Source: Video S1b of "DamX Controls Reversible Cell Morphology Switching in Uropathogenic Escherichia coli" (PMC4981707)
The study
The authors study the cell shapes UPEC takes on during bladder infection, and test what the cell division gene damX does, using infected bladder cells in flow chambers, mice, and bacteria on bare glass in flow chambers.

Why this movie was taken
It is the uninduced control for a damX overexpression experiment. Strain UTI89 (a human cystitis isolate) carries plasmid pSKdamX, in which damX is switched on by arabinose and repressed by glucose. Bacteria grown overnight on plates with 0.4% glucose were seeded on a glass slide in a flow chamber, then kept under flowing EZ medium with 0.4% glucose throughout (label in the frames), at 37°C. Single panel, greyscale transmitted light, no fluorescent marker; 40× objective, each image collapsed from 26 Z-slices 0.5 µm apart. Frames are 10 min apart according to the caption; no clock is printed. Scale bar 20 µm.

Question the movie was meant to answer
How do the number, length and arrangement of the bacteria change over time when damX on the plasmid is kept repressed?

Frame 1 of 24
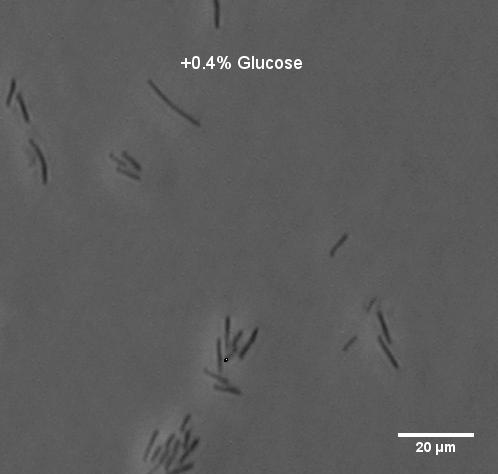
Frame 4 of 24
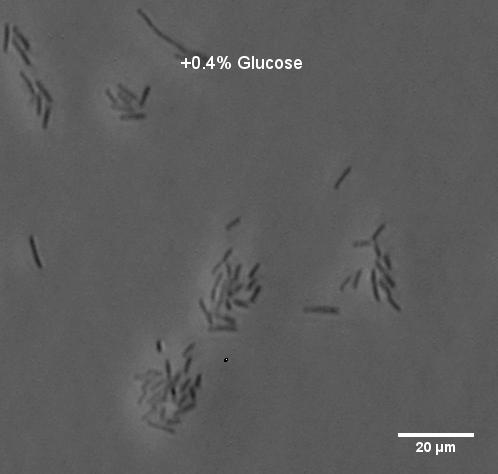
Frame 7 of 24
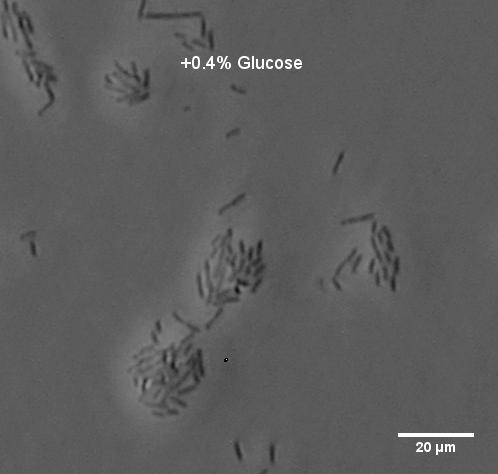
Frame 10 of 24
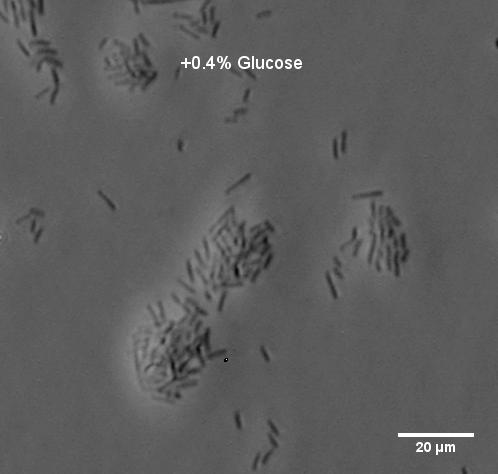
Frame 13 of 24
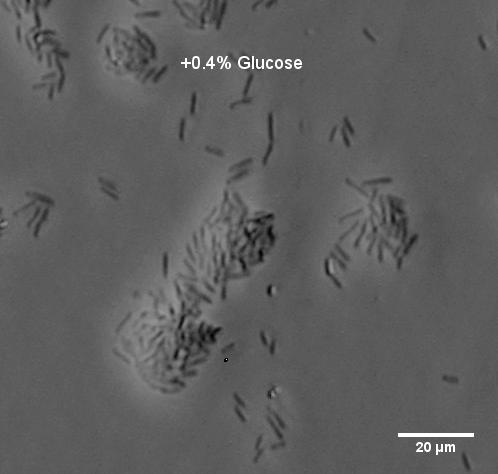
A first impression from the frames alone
The glucose control and the arabinose-fed empty-vector control may be one recording. From the earlier summary, and not checkable in these frames alone: the field of Video S1c matches this movie frame for frame where they overlap. If so, one label is wrong and the two videos are not independent controls. This movie would still be a short-rod baseline, but could not itself show that glucose represses plasmid damX.

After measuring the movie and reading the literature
Two control videos come from one recording
In all 24 of 24 frames, the video labelled as damX-plasmid bacteria in glucose and the video labelled as empty-vector bacteria in arabinose show the same individual bacteria, shifted sideways, so at least one label must be wrong and the two are not independent controls.

What cannot be settled here comes first: the pixels do not say which label is wrong, or why. What they do show is clear.

The damX experiment rests on a simple logic. Bacteria with the damX plasmid become filaments in arabinose. Two controls should stay short: the same strain kept in glucose, so the gene is off (Video S1b), and an empty-vector strain fed arabinose (Video S1c). The first reader suspected that these two videos are one recording. They are.

Without being told where to look, registration placed 24 of 24 S1b frames on the S1c frame of the same number at one constant shift, 318 px sideways and 18 px vertically (correlations 0.925-0.986). The right third of S1c is the left third of S1b. There, segmented bacteria coincide (Jaccard 0.92-0.96 in 24 of 24 frames, against at most 0.58 with the next frame). The cloudy shading at frame 15 occurs in both, and stage drift agrees within a pixel at 23 of 23 steps. Video S1a, searched the same way, matches neither (0 of 66 sampled pairs each, at most 0.35).

Could these be separate exposures of neighbouring positions? Noise in empty background, with the fixed camera pattern removed, matches its own partner frame best in 23 of 23 frames tested; frame 15 was left out. The correlation is modest, about 0.2. Both files carry an 8-pixel compression grid, placed differently, and separate compression would weaken it (inference).

It follows, as inference, that at least one caption is wrong. Both conditions predict short rods. S1c has a different scale-bar style, and its 20 um bar is 7% shorter at the same pixel scale, which weakly favours S1c as the mislabelled file.

The biological cost is limited. That glucose represses plasmid damX is also supported by filament reversal in S1a, a glucose series in Fig. 5g-l that by eye is another field, and the DamX blot in Fig. 6. The empty-vector control is more exposed: in what was examined it appears only in S1c, its caption and one sentence of text. Figs. S1-S5 show no empty vector, and the strain is missing from Table S2's strain list. If S1c is mislabelled, that control has no visible evidence there. It may still be true.

No correction was found in PMC searches; PubPeer was out of reach. The kind of error is known as 'duplication with repositioning' (PMC4941872), and an honest file mix-up is sufficient. Only this instance is new. It is a provenance finding, not a biological one.

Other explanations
1. Two separate recordings that look alike: excluded (under 0.5%). Individual cells match in 24 of 24 frames, while S1a never exceeds 0.35 with the same method.
2. Two overlapping stage positions in one chamber, exposed separately: under 1%. Separate exposures would not share frame-specific noise (23 of 23 frames) or one fixed integer offset. The modest noise r of about 0.2 is the only measurement that leaves it any room. It would not rescue the labels: the cells would still be one culture.
3. Match produced by fixed camera pattern, labels or compression: excluded. Labels masked, temporal median removed, wrong-frame and shifted controls near zero; the 8-px compression grids sit at different places relative to the image.
4. Archive served one file twice: excluded, since crop size, burned-in label, contrast and bar differ. The wrong source stack used at export fits.
5. Both labels wrong: about 5%, untestable here.

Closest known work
Nearest: PMC4941872 (opened), Bik et al., who define 'Category II, duplication with repositioning': microscopy images with a clear overlap, one shifted relative to the other. Same kind. It screened papers of 1995-2014, so this 2016 paper lies outside its years. What is left as new is only this instance, in videos.
PMC4981707 (source, opened): presents the two videos as separate controls; no overlap stated.
PMC9233674 (opened): later DamX study in UTI89; the terms searched (pBAD33, empty vector, arabinose, glucose, Khandige) returned only its citation of the source paper.
PMC11410268 (opened): UTI89 filaments by arabinose-induced ftsZ; cites the source for damX dependence; no comment on these videos in passages searched.
PMC8545084 (not opened; summary): mBio erratum for reversed supplementary files in another paper.
No correction of the source paper found; PubPeer and the journal site could not be checked.

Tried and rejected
Single-frame background-noise test: r 0.25 same frame, 0.21 next frame; mostly fixed camera pattern, so not evidence; replaced by the median-subtracted test. Noise r is about 0.2 rather than near 1. At the strictest mask for frames 13-24 (2,245 px) one wrong-frame pair reached 0.117, still below every own-frame value (0.147-0.272). Low block correlations in frame 1 (0.67, 0.56) are in nearly empty blocks. A check printed nothing; rerun as a check. Dust-speck test impossible (outside overlap). Deciding the label from cell shape rejected: both conditions predict rods. Fig. 5g-l compared by eye only.

